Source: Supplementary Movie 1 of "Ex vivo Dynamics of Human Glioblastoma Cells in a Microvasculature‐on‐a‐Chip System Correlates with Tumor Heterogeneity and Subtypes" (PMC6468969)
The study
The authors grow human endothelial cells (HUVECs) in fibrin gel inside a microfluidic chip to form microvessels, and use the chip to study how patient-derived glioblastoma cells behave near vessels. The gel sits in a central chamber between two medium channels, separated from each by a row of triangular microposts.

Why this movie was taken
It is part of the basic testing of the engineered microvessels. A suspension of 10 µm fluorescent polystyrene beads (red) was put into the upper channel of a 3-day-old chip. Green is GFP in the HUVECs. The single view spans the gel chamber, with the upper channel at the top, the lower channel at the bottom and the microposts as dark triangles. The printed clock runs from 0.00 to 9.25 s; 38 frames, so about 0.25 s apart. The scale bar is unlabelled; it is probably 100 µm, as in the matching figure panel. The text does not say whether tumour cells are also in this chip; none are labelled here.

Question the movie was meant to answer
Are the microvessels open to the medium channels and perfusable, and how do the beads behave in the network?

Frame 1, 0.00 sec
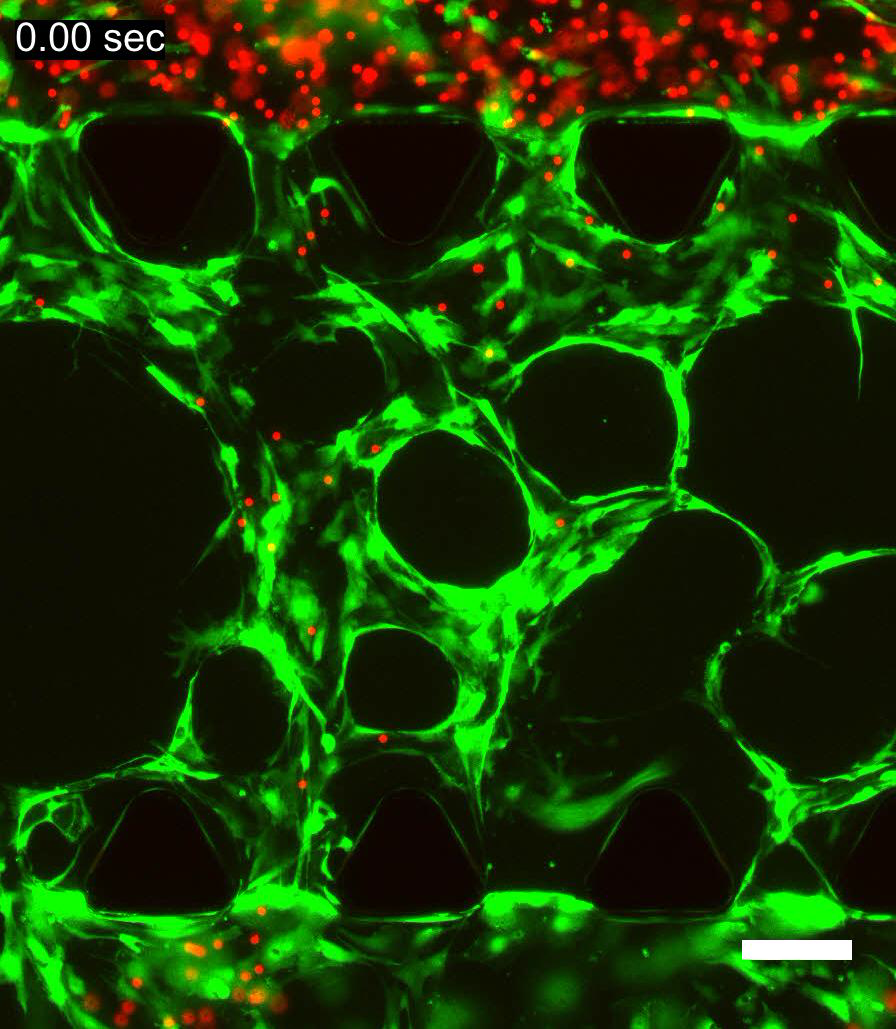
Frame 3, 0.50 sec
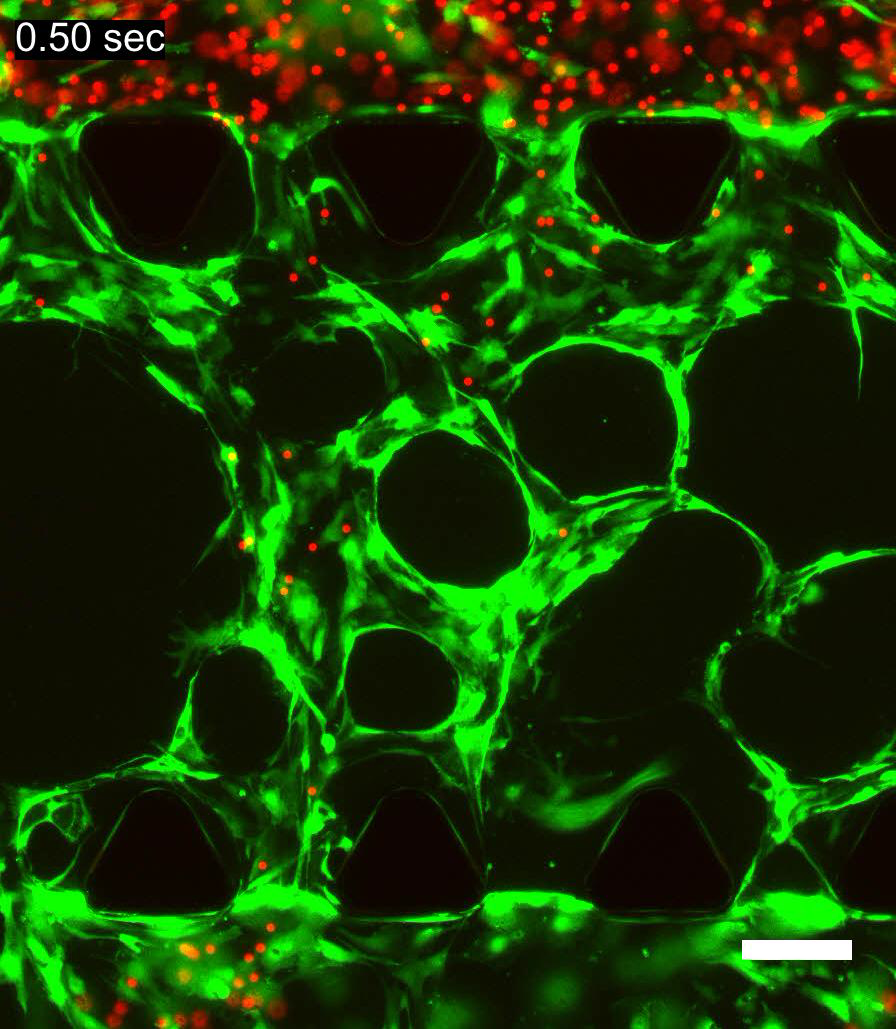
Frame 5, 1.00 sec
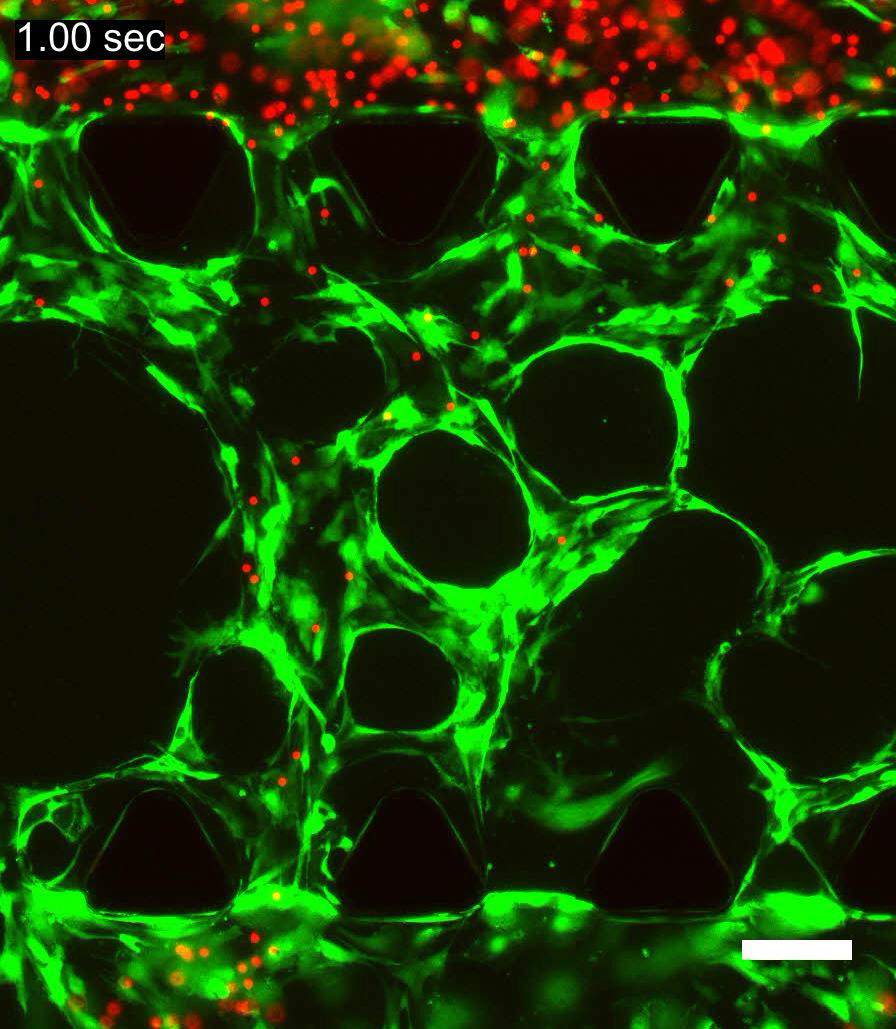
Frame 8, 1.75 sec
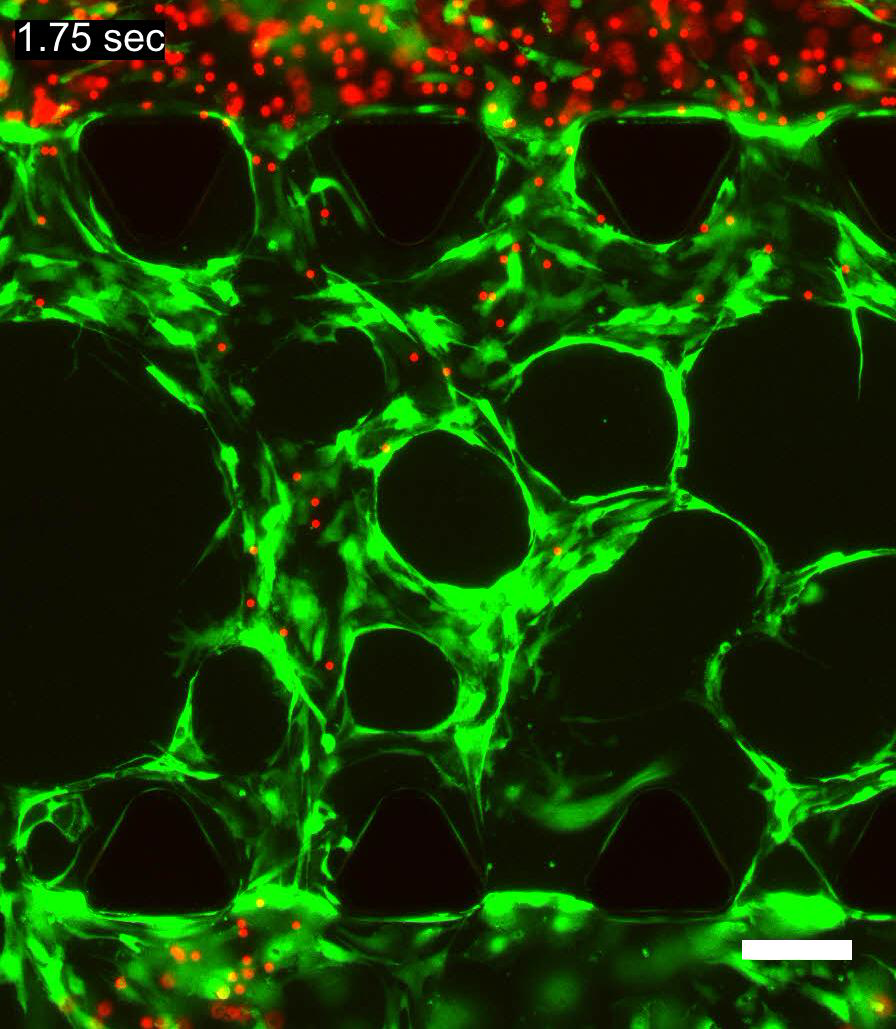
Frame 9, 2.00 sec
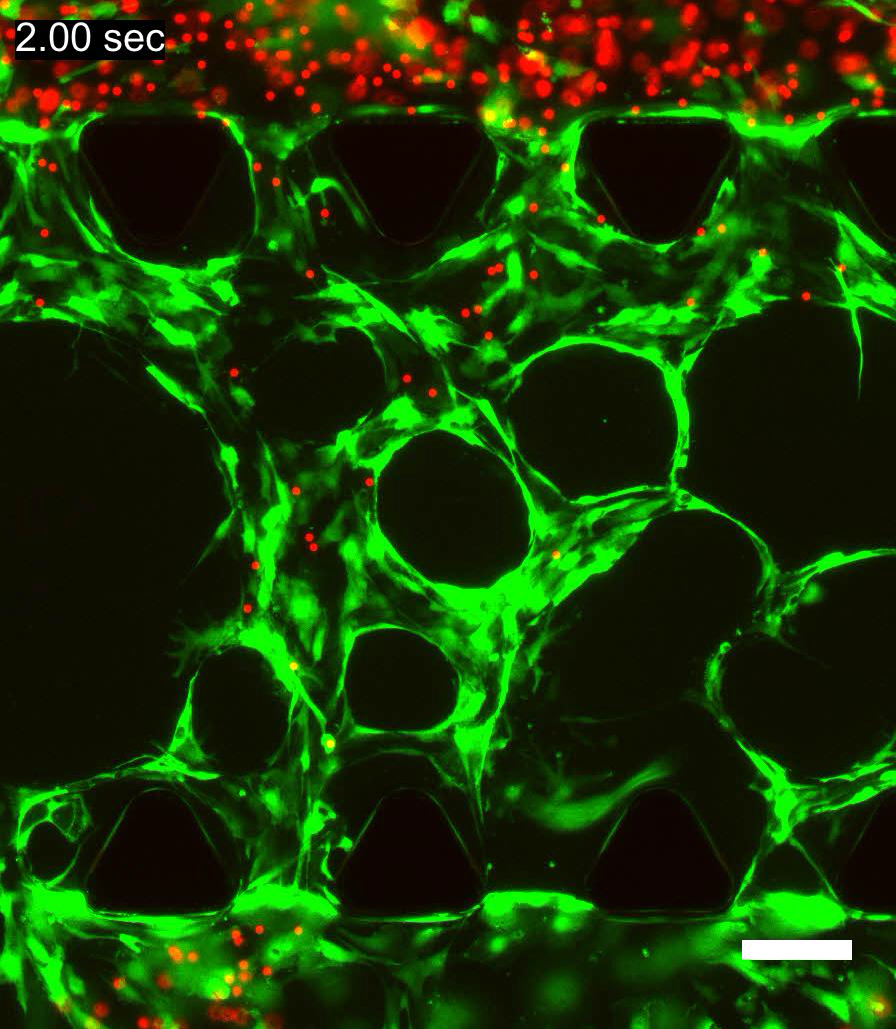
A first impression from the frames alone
Flow falls too quickly for the medium levels to be equalising through these vessels. Seen: at matched places beads slow within seconds. On the outer feeder, steps go from about 29 to 20 to 12-13 µm per quarter second (if the bar is 100 µm). Peaks beside the central island go from about 65-76 µm to about 43 µm. The summary suggests medium levels equalising. Inference: if the neck lumen is a few tens of µm across, 400 µm/s carries only about a nanolitre per second. Over nine seconds, even many such outlets would barely change the level in a millimetre-sized port (port size is not given). A relaxation over seconds points to something faster: the bead-loading pulse dying away in the upper channel, droplet (Laplace) pressure at an inlet, elastic recoil of the gel or vessels, or clogging outside the view. That changes what the movie says about the sustained perfusion state.

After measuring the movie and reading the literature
Bead flow in chip vessels halves within seconds
In the one nine-second bead movie available, flow through lab-grown vessels slows to about half, and beads in the feeding channel beside them slow too, so the movie shows that the vessels are open but not how fast they are perfused over time; the cause was not tested.

The cause of the slowing was not tested: port levels, port size, loading time and position of the view are unreported, and only one movie shows flow.

The movie was made to show that three-day HUVEC vessels are open at both ends. They are: beads enter the upper gaps, cross the network and leave by the lower left gap. The question is whether the flow is fading.

It is. I matched different beads passing the same place in the same direction at different times. Speed falls by about 10% per second (interval 8-11%; 189 track pairs), and in 93% of 94 pairs over 3 s apart the later bead is slower. The fall is resolved in 6 of 7 measurable routes; the right gap is not resolved and the right branch could not be measured. By the end speed is about half. Backward tracking reverses the sign and synthetic steady flow gives nearly none. A time shuffle leaves a residue of 3% per second, so the true rate may be somewhat lower. The curve is better fitted by a step-like fall around 4 s than by an exponential. Counts of beads crossing fixed lines show no consistent fall, but are small.

Similar slowing across routes suggests a shared driving pressure rather than one blocked vessel, although near-stationary tracks rise from 2 to about 10. In the upper channel a layer of beads drifts left and slows at 0.10-0.14 per second in 2 of 4 bands; a third gives a broad 0.06 and the fourth is unresolved.

This qualifies the first reader's argument that vessels carry too little for levels to equalise in seconds. That holds for narrow lumens, but the estimate runs from hundreds of seconds at 60 µm to under 30 s at 150 µm, on assumed ports. Levels could also rebalance along the wide upper channel, past the vessels, in roughly 5-32 s for assumed ports. So "too quick through these vessels" is reasonable, while "too quick for any level equalisation" is not shown. A loading pulse rebalancing along that channel, perhaps with droplet pressure, is my preferred reading at about even odds. It needs the view off-centre or unequal ports.

The paper calls its culture flow "transient" without a duration, shows one still and simulates a constant 10 Pa. Falling head in gravity-fed chips is known, and the nearest vessel-chip paper measures it over a day. New here is only the seconds-scale rate in one clip. The clip proves the vessels are open, not their sustained flow.

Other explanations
1. Upper and lower levels equalising through the vessels, the reading the first reader disputes: about 15%. With assumed 20 mm2 ports and 5-30 outlets, a Poiseuille estimate gives 170-1000 s for 60 µm lumens but 4-26 s for 150 µm lumens. Lumen depth was not measured. Disfavoured, not excluded; smaller ports would shorten it.
2. Droplet (Laplace) pressure at a port: about 17%, and can act together with the preferred reading. For: no cost in time scale. Against: nothing in the movie; untestable here.
3. Clogging: about 6%. For: near-stationary tracks rise from 2 to about 10. Against: local clogging should divert flow, not slow 6 of 7 routes alike. Clogging outside the view is untested.
4. Elastic recoil of gel, vessels or plastic: about 5%. Against: frame registration is 0.0 px, which tests whole-field shift only, not local wall motion.
5. Tracking, sampling or bead-height bias: about 3%. Reversal and synthetic controls pass; the shuffle residue of -0.033 suggests at most part of the slope. Bead height cannot be measured in 2D, though peak sharpness is constant.
Unlisted causes: the remaining few per cent.

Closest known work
Nearest: PMC10745711 (opened): placental microvessels in a chip; pressure gradient drops quickly over 24 h by day 5 once lumens open; 25 s bead movies give mean speeds. Same assay; differs in hours-scale decay with added reservoirs, and no within-movie slowing in the passages read.
PMC12122956 (opened): hydraulic head and flow gradually decrease in gravity-driven chips. Same principle; no vessels.
PMC12383887 (opened): inlet and outlet pressure logged to equilibrium over about 40 h. Same quantity, far slower, taller column.
PMC9062321 (abstract only): inlet menisci as variable pressure sources in channel networks. Relevant to the droplet rival.
Left as new: only the seconds-scale rate in this one clip and the slowing seen in the feeding channel alongside the vessels.

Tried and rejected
Whole-band cross-correlation of the upper channel gave no clear peak; displacement histograms against far-frame nulls were needed. Motion-streak length cannot give channel speed: even the fastest neck beads do not streak. A three-frame triplet test crashed on its last part and is not used. Beads crossing fixed lines do not show falling flux: crossings fall at y=330 (10, 9, 5) and 560 (8, 10, 3) but rise at y=430 (1, 1, 5) and 870 (2, 6, 6); early fast crossings may be missed and bead numbers in view rise from 44 to 69, so they neither support nor refute. The outermost channel band (y 20-45) gave no reliable rate (z 4.0 against a null of 3.8). Apparent matches near +650 px per frame could not be verified and are not used. Port size, channel length and lumen diameter in a check are assumptions.

